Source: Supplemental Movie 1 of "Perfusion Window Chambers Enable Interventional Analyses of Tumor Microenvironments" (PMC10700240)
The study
The authors build a plastic dorsal window chamber with inlet and outlet microchannels, so that stains or drugs can be perfused over living tumor tissue during confocal microscopy. They compare channel layouts by fluid-flow simulation and in vivo.

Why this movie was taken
It is the in vivo counterpart of the flow simulations. Left panel: chamber with the 4-channel (two-tier) design, shown in grey; the label says "With saturation indicator", so red there most likely marks saturated pixels, not a second dye. Right panel: 8-channel (three-tier) design, shown in red. The signal is probably fluorescent dextran (FITC or rhodamine, 2,000,000 Da) in PBS; the dye, flow rate and tumor line are not stated for this movie. Smaller insets are labelled Frame 68 (left) and Frame 72 (right). The file appears to be a screen recording with playback bars and a cursor; these are not data. Scale bars 1000 µm; no real-time clock is visible, and the panels use different display colours.

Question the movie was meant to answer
How does perfused fluid spread across the chamber over time with each channel design?

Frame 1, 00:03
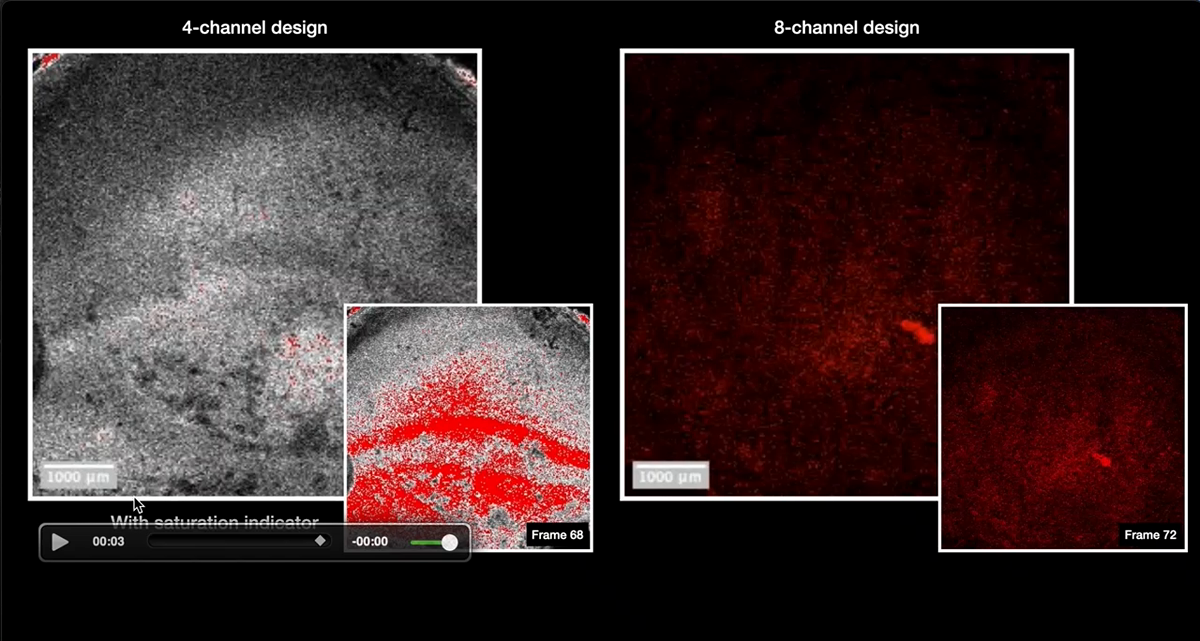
The system is living mouse tumor tissue beneath a dorsal skinfold window, with a thin fluid space above it that the side channels feed. Blood vessels normally supply this tissue from within; here the perfusate reaches it from its exposed face. The tracer is probably 2,000,000 Da dextran, whose hydrodynamic radius of about 27 nm (PMC4368817) means it would take many hours to diffuse a millimetre, so rapid spread across this roughly 6 mm field would have to be carried by flow. In a model fitted to tumor dextran data, dextran this large penetrates the interstitium poorly (PMC3615073), so the signal should mainly report fluid over the tissue and in its crevices, not uptake by cells. The experiment asks whether more channels distribute that fluid more evenly.

In the 4-channel chamber, signal is uneven: a broad brighter zone crosses the tissue, one patch holds scattered saturated pixels, and the upper margin and irregular patches lower down stay dim. Those dim patches may be raised or absorbing tissue that excludes fluid. The 8-channel chamber is weak and diffuse, slightly stronger near its centre. Its compact streak, about 0.5 mm long, also appears in the Frame 72 inset, suggesting a fixed object or trapped dye. The Frame 68 inset shows a heavily saturated band across the 4-channel tissue. Tissue autofluorescence, earlier dye or tracer left after perfusion could explain the present signal, because the 4-channel clip shows no playing time left. Brightness cannot be compared between panels.

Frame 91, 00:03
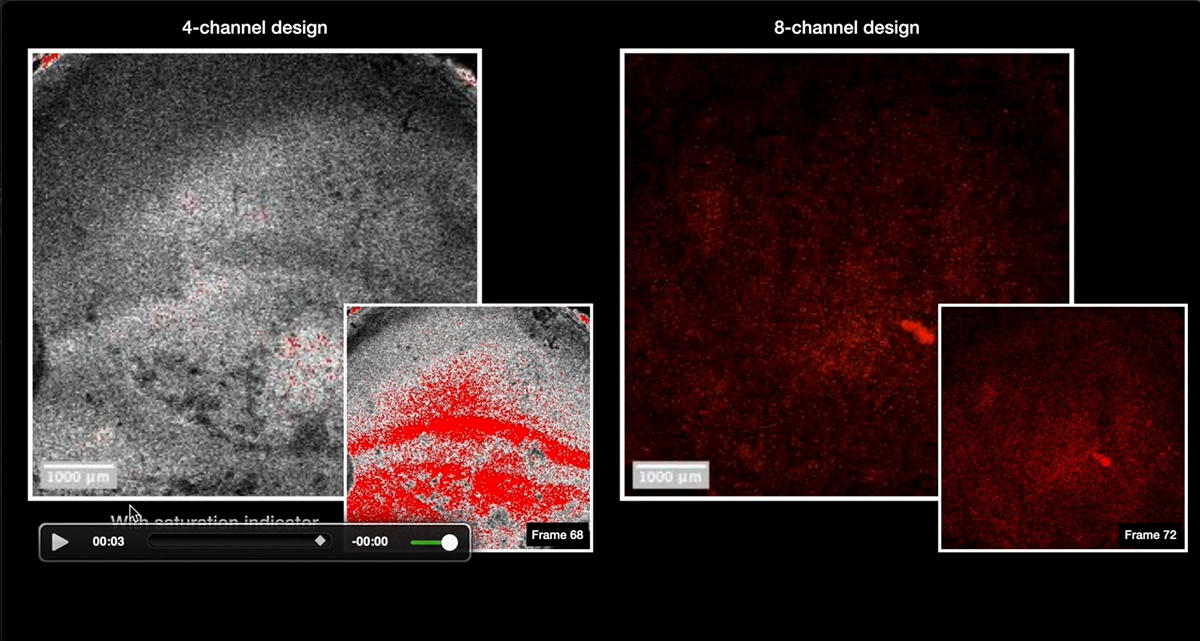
Neither chamber shows any fluid movement in this interval. In the 4-channel chamber the bright zone, the partly saturated patch and the dim patches of tissue keep their outlines. In the 8-channel chamber the faint central signal and compact streak are equally fixed. This stillness says nothing about flow or about whether the tissue retains dye, because the embedded clip looks paused, with no playing time left.

The view is therefore probably the clip's last frame. In that case, the 4-channel tissue being far less saturated here than in the Frame 68 inset could mean that tracer peaked and was then partly washed out, leaving some in slow-flow pockets or crevices. If it were instead an opening or poster image, the same difference would mean filling still to come. Only running frames can separate these.

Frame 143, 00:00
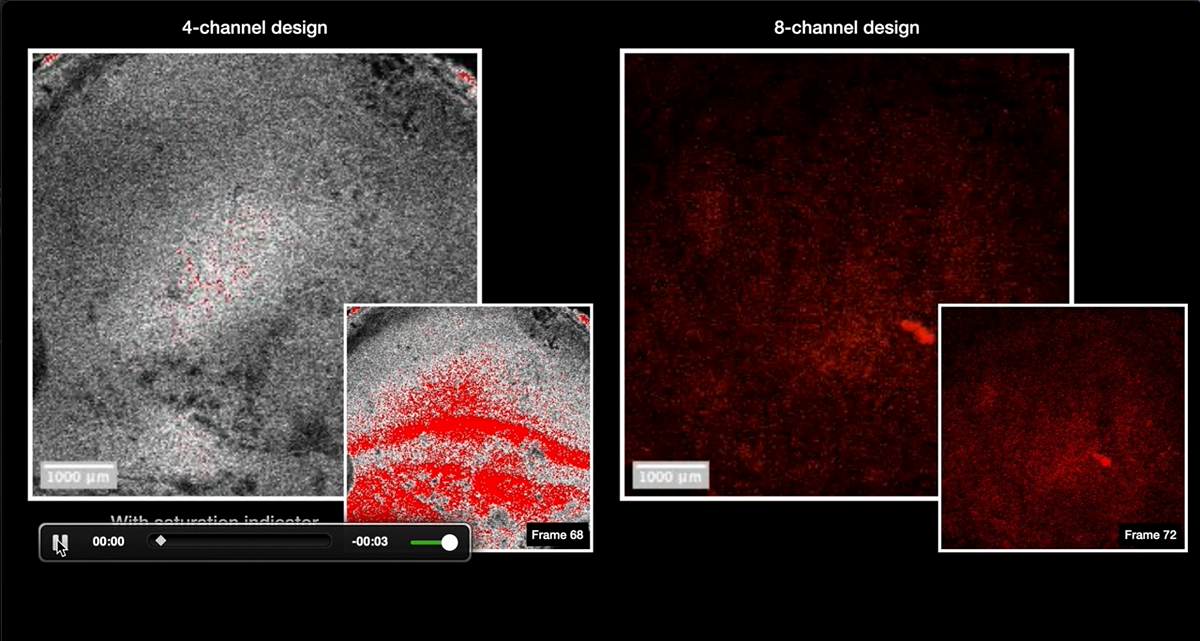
The recording has jumped back to the start of the 4-channel clip, so this difference is not fluid moving forward in time. The view shown until now was that chamber's end state, so it does not represent filling still to come.

Near the start, the tissue carries an oval bright zone 2–3 mm long at its centre, lightly saturated, with a smaller bright patch below. This is probably autofluorescence, residual dye or the first tracer, strongest where the tissue surface lies nearest the focal plane. By the end, signal had become broader and patchier, with a bright pocket lower down and a darker upper margin. If the Frame 68 inset belongs to this clip, fluid probably filled the chamber and then largely cleared, though a focus shift could alter the pattern too.

The 8-channel view is unchanged and apparently not playing, so the designs cannot yet be compared.

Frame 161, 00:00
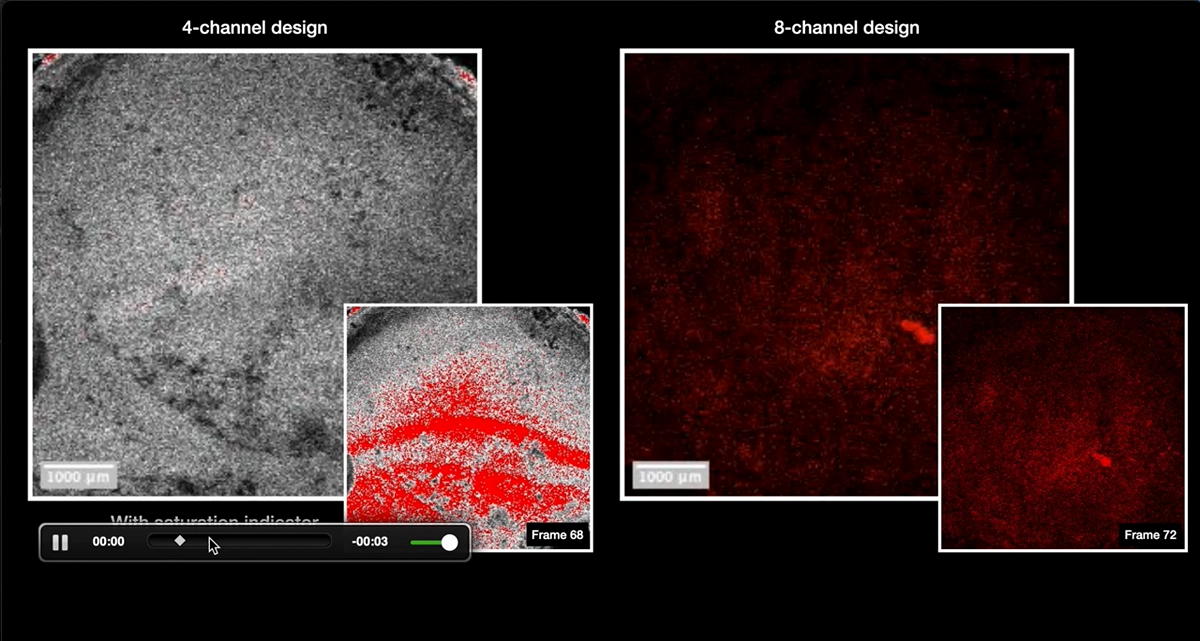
Fluid in the 4-channel chamber has probably begun to move across the tumor surface. The central oval and the smaller patch below it hold steady at first; then the pattern changes abruptly. Signal briefly forms a broad zone across the tissue, rising by nearly half along one lateral side while the lower patch loses about a quarter, then becomes more even, leaving a thin oblique band with few saturated pixels near the oval's lower edge. The visible upper field gains roughly a tenth overall and the oval dims only slightly, so spreading of a standing pool is not enough. A weak pulse of tracer entering from the brightened side, mixing with residual dye, fits better; diffusion of so large a dextran would be far too slow unless frames are hours apart. A change of focus could also add signal.

The mottled dark patches stay in place, so the tissue has not slid sideways, and they probably mark raised or absorbing tissue. Fixed autofluorescence alone now explains the oval poorly, but perfusion pressure could also have pushed the tissue out of focus. The heavy saturation of the Frame 68 inset has not appeared. The 8-channel chamber is unchanged, apparently still not playing.

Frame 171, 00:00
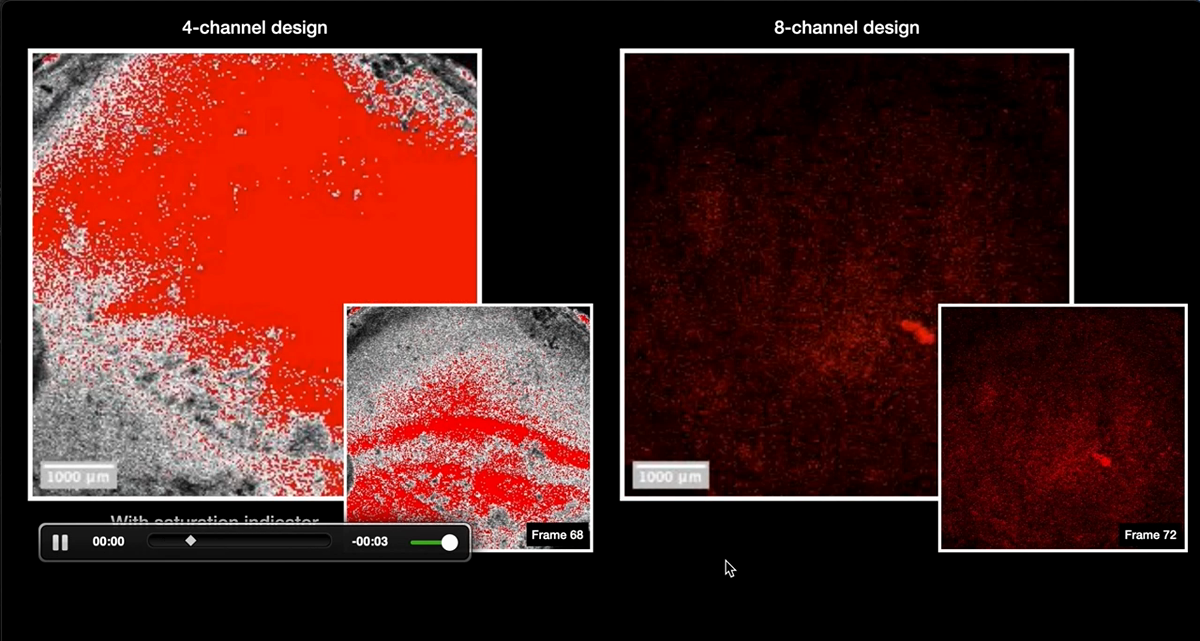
A concentrated tracer bolus is now sweeping across the tumor surface in the 4-channel chamber. The tissue first dims, leaving only the oblique band; a saturated tongue then appears, already densely saturated for about 3 mm from one lateral edge with scattered saturation beyond, and widens across most of the central and upper tissue. Such a broad, directional front fits bulk flow, probably laminar, from an inlet beyond that edge. It enters from the side that brightened briefly before, so that earlier rise may have been a dilute leading edge. The dimming between them may be clear fluid displacing residual dye, or a focus shift.

Filling is uneven: the front stops along the mottled lower tissue, and the far lower corner stays unsaturated. Raised tissue probably narrows the fluid gap there and steers flow along the easier path, though channel layout could do the same. Small unsaturated specks within the front probably mark raised or absorbing tissue. Saturation hides concentration differences behind the front and does not show that tracer entered the tumor. The 8-channel chamber is unchanged.

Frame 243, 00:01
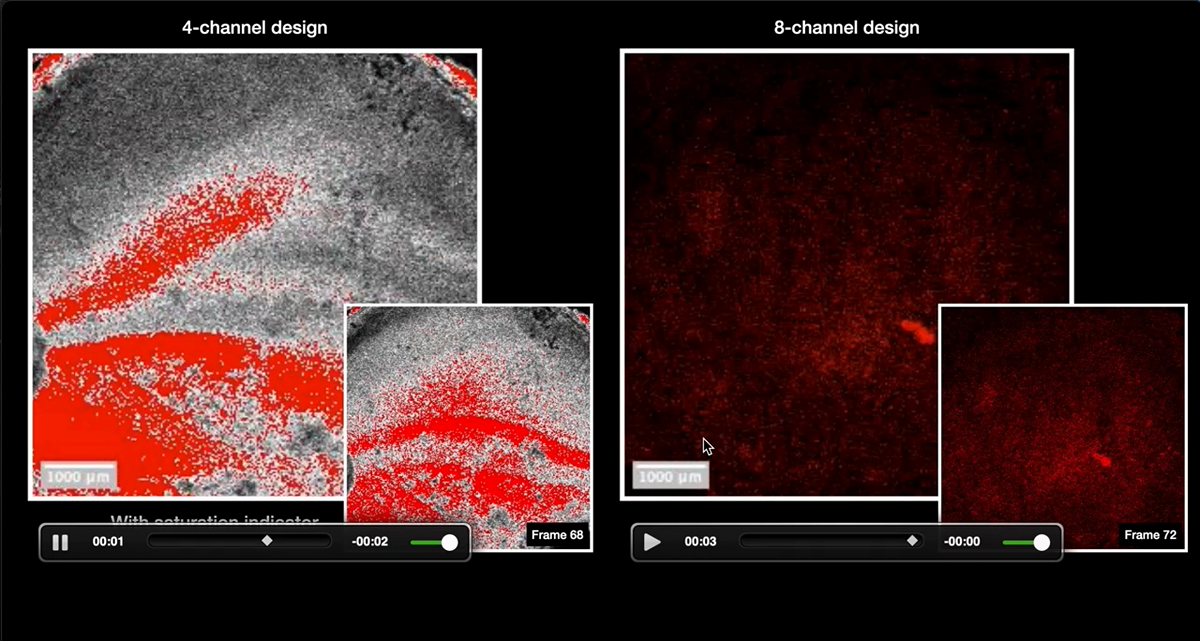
The 4-channel chamber fills completely and then begins to wash out. Tracer covers the last open areas, including the far lower corner and nearly all the mottled tissue, so these areas fill late rather than excluding fluid, as I first suggested. After a saturated plateau that hides any concentration change, unsaturated fingers enter from the same side as the bolus, which fits clear perfusate following it along laminar streams.

Clearance is as uneven as filling. The upper tissue drops below saturation first, while a tapering band persists toward the opposite side and the lower tissue, filled last, stays heavily saturated behind a sharp curved edge. Last in and last out suggests slow flow there, probably where raised tissue narrows the gap, with crevices holding dye; binding or uptake is not shown. The Frame 68 inset shares a curved band but also carries saturation over tissue that has cleared here, so it does not record this stage.

The 8-channel clip sits at its end, so its faint signal is a final state, not evidence of poor filling.

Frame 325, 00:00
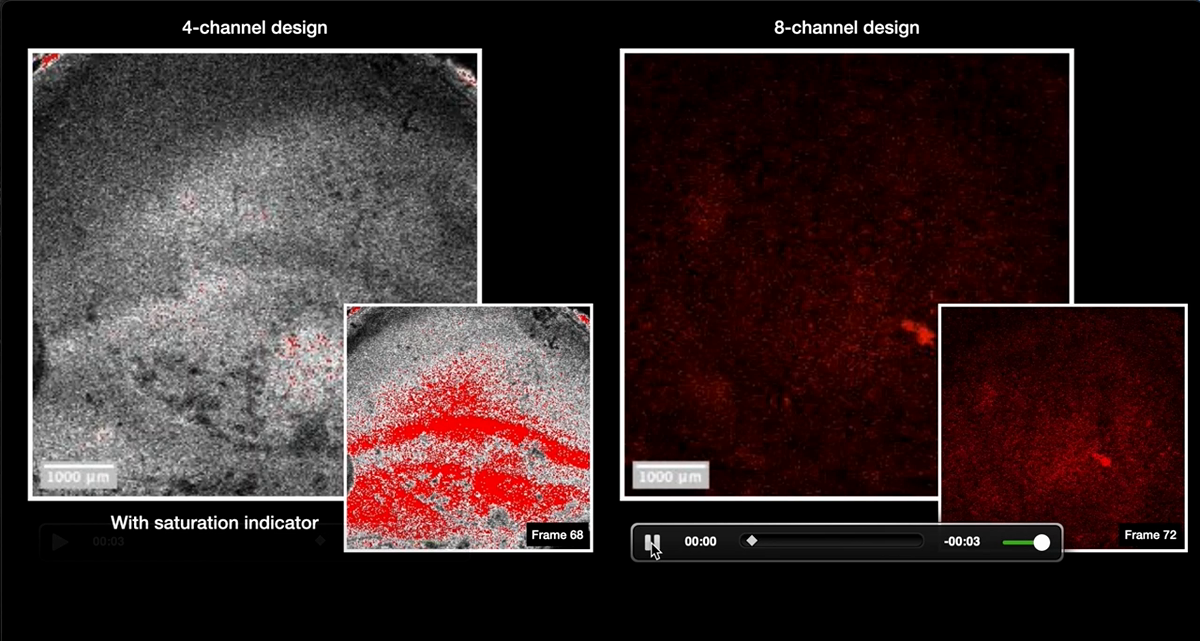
The 4-channel chamber clears most of its tracer, but two renewed rises interrupt the washout. The upper tissue darkens while a saturated pool shifts over the lower tissue; the pattern then nearly freezes for a few clip frames, as if flow had slowed or stalled. It next changes abruptly: the pool breaks up and signal spreads over the central and upper tissue as a broad dome with a dense curved band, matching the Frame 68 inset. The saturated share of the upper tissue climbs from about 4% to 20%, falls back to 4%, climbs to about 20% again with the same dome and band, then drops quickly to a thin arc.

Each rise needs fresh dye or dye pushed back from slow pockets, so repeated pulses, or flow restarting or reversing after a stall, are likely. The mottled tissue keeps its place throughout, so it did not slide sideways, though a focus shift could contribute.

The clip ends with faint signal over the tissue and one speckled pocket beside the mottled area, probably dye held in slow flow or a crevice rather than taken up by cells.

The 8-channel clip now restarts. Its central glow is weaker than in its end state, suggesting a little tracer remains there afterward. The compact streak is already present, favouring a fixed object or dye trapped beforehand.

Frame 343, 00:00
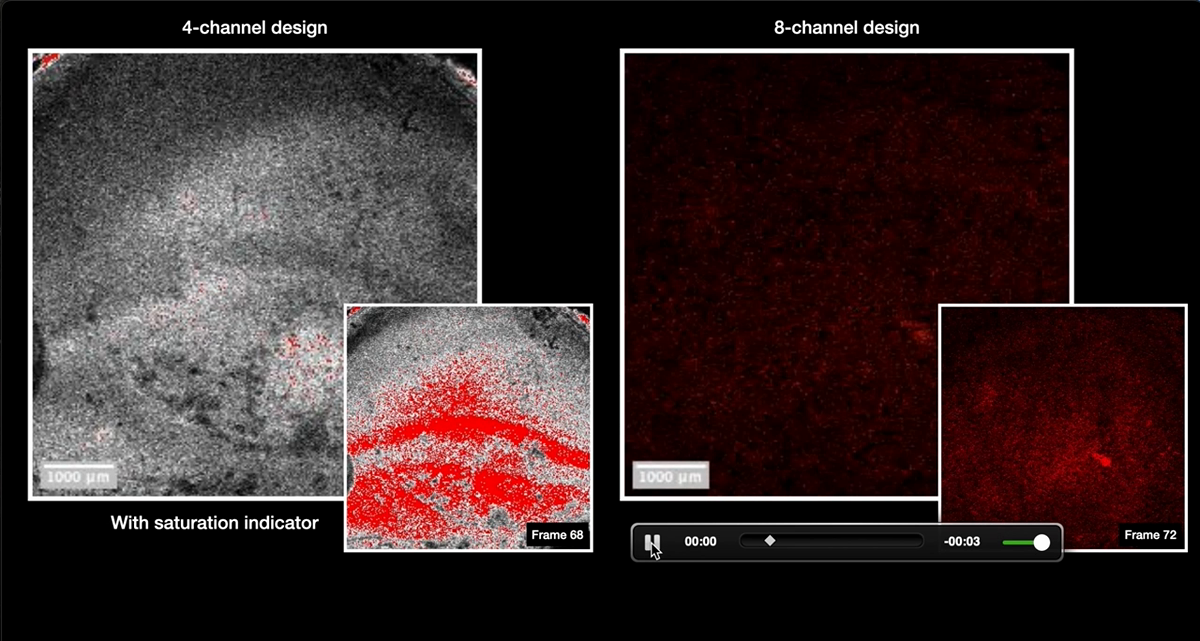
The 8-channel chamber probably responds here to the start of perfusion, and the first faint tracer may arrive at the end of the interval. The tissue's central glow, its small lateral patches and the compact streak hold steady at first. The streak then abruptly loses about half its brightness and the patches fade, while the overall signal hardly changes and one lateral margin brightens slightly. A further, broad dimming of roughly a fifth follows. Finally a weak rise appears along that lateral margin and over the upper tissue, while the centre stays dim.

The streak keeps its place, so the tissue has not slid sideways. Loss confined to the tissue's own features, without a general loss, fits a focus shift better than washout: incoming fluid probably raises the pressure and moves the soft tissue away from the focal plane. Clear fluid rinsing off residual dye could explain the later broad dimming, but should spare a fixed object. The streak is bright again in the Frame 72 inset and in the end state, so its dimming is reversible, which also favours focus, although dye could refill a crevice.

The 4-channel tissue also dimmed before its bolus, so a focus shift deserves more weight there too. That clip remains at its end.

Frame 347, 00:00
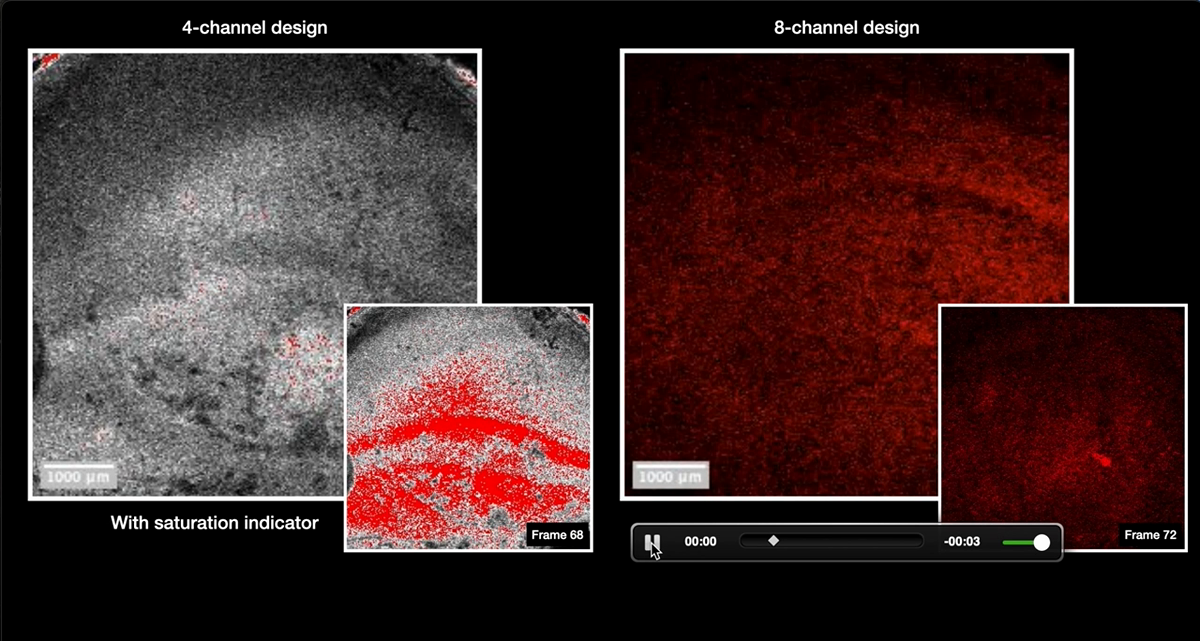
Tracer now probably enters the 8-channel chamber in strength. Signal first rises slightly over much of the tumor surface, then abruptly and far more strongly, brightest toward one lateral side and fading across to the other and the upper margin. A return to focus should have restored the central glow and the compact streak; instead the pattern is new and the streak almost merges into its brighter surroundings. Flow from an inlet beyond the brighter side fits better.

The tracer arrives as a broad gradient, with no sharp-edged tongue. On the brighter side, a dark curved strip separates a bright upper band from the main signal. It may be clear fluid between laminar streams from neighbouring channels, or a tissue ridge or vessel narrowing the fluid gap; whether it later fills would help decide. Broader entry would suit more channels, but without a saturation display here the softer edge is not proof of more even delivery. The 4-channel clip remains at its end.

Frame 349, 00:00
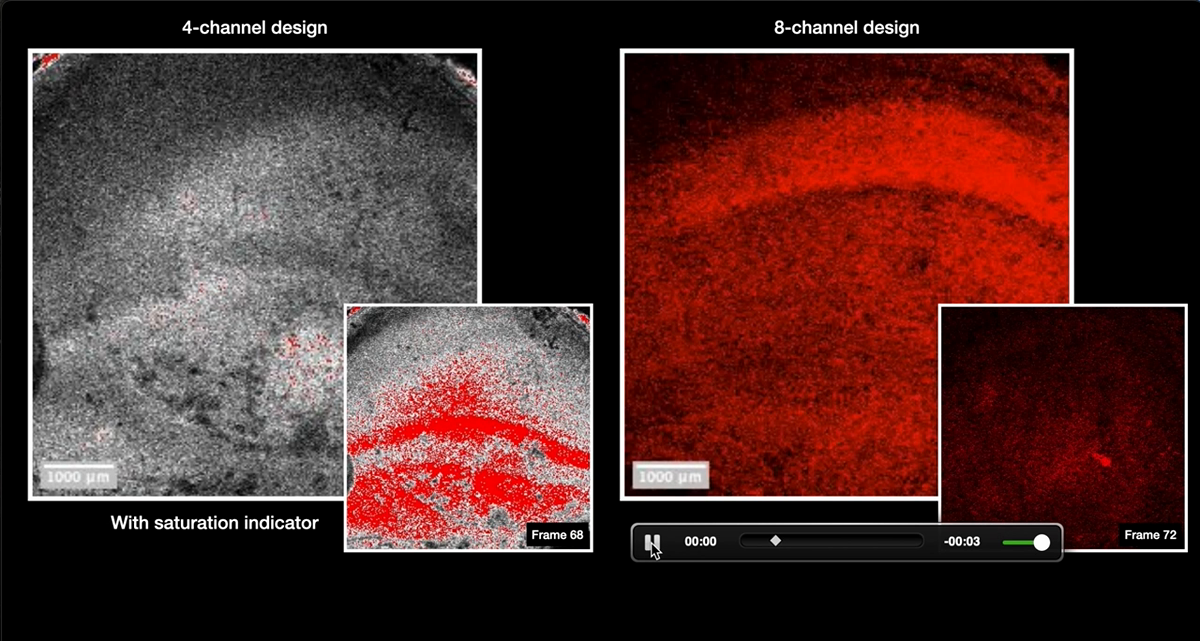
A concentrated tracer stream now crosses the tumor surface in the 8-channel chamber. The short bright strip at one lateral edge has become an arched band, about 1 mm wide and reaching nearly across the field, brightest on the side where signal first strengthened. This supports bulk inflow from that side. Tissue below the band brightens more modestly but broadly, while the upper margin stays dim, so some tracer spreads widely as most follows one path.

The band has a sharp inner edge, so my description of delivery as a broad gradient fitted only its earliest phase. The dark strip stays unfilled along that edge as tracer rises on both sides, which favours a tissue ridge or fold, though a stable layer of clear fluid is possible. A similar arch appeared during the 4-channel rebound; perhaps fluid collects around domed tissue in both chambers, or the focal plane cuts a curved fluid layer. So far, eight channels have not produced even coverage. The 4-channel clip remains at its end.

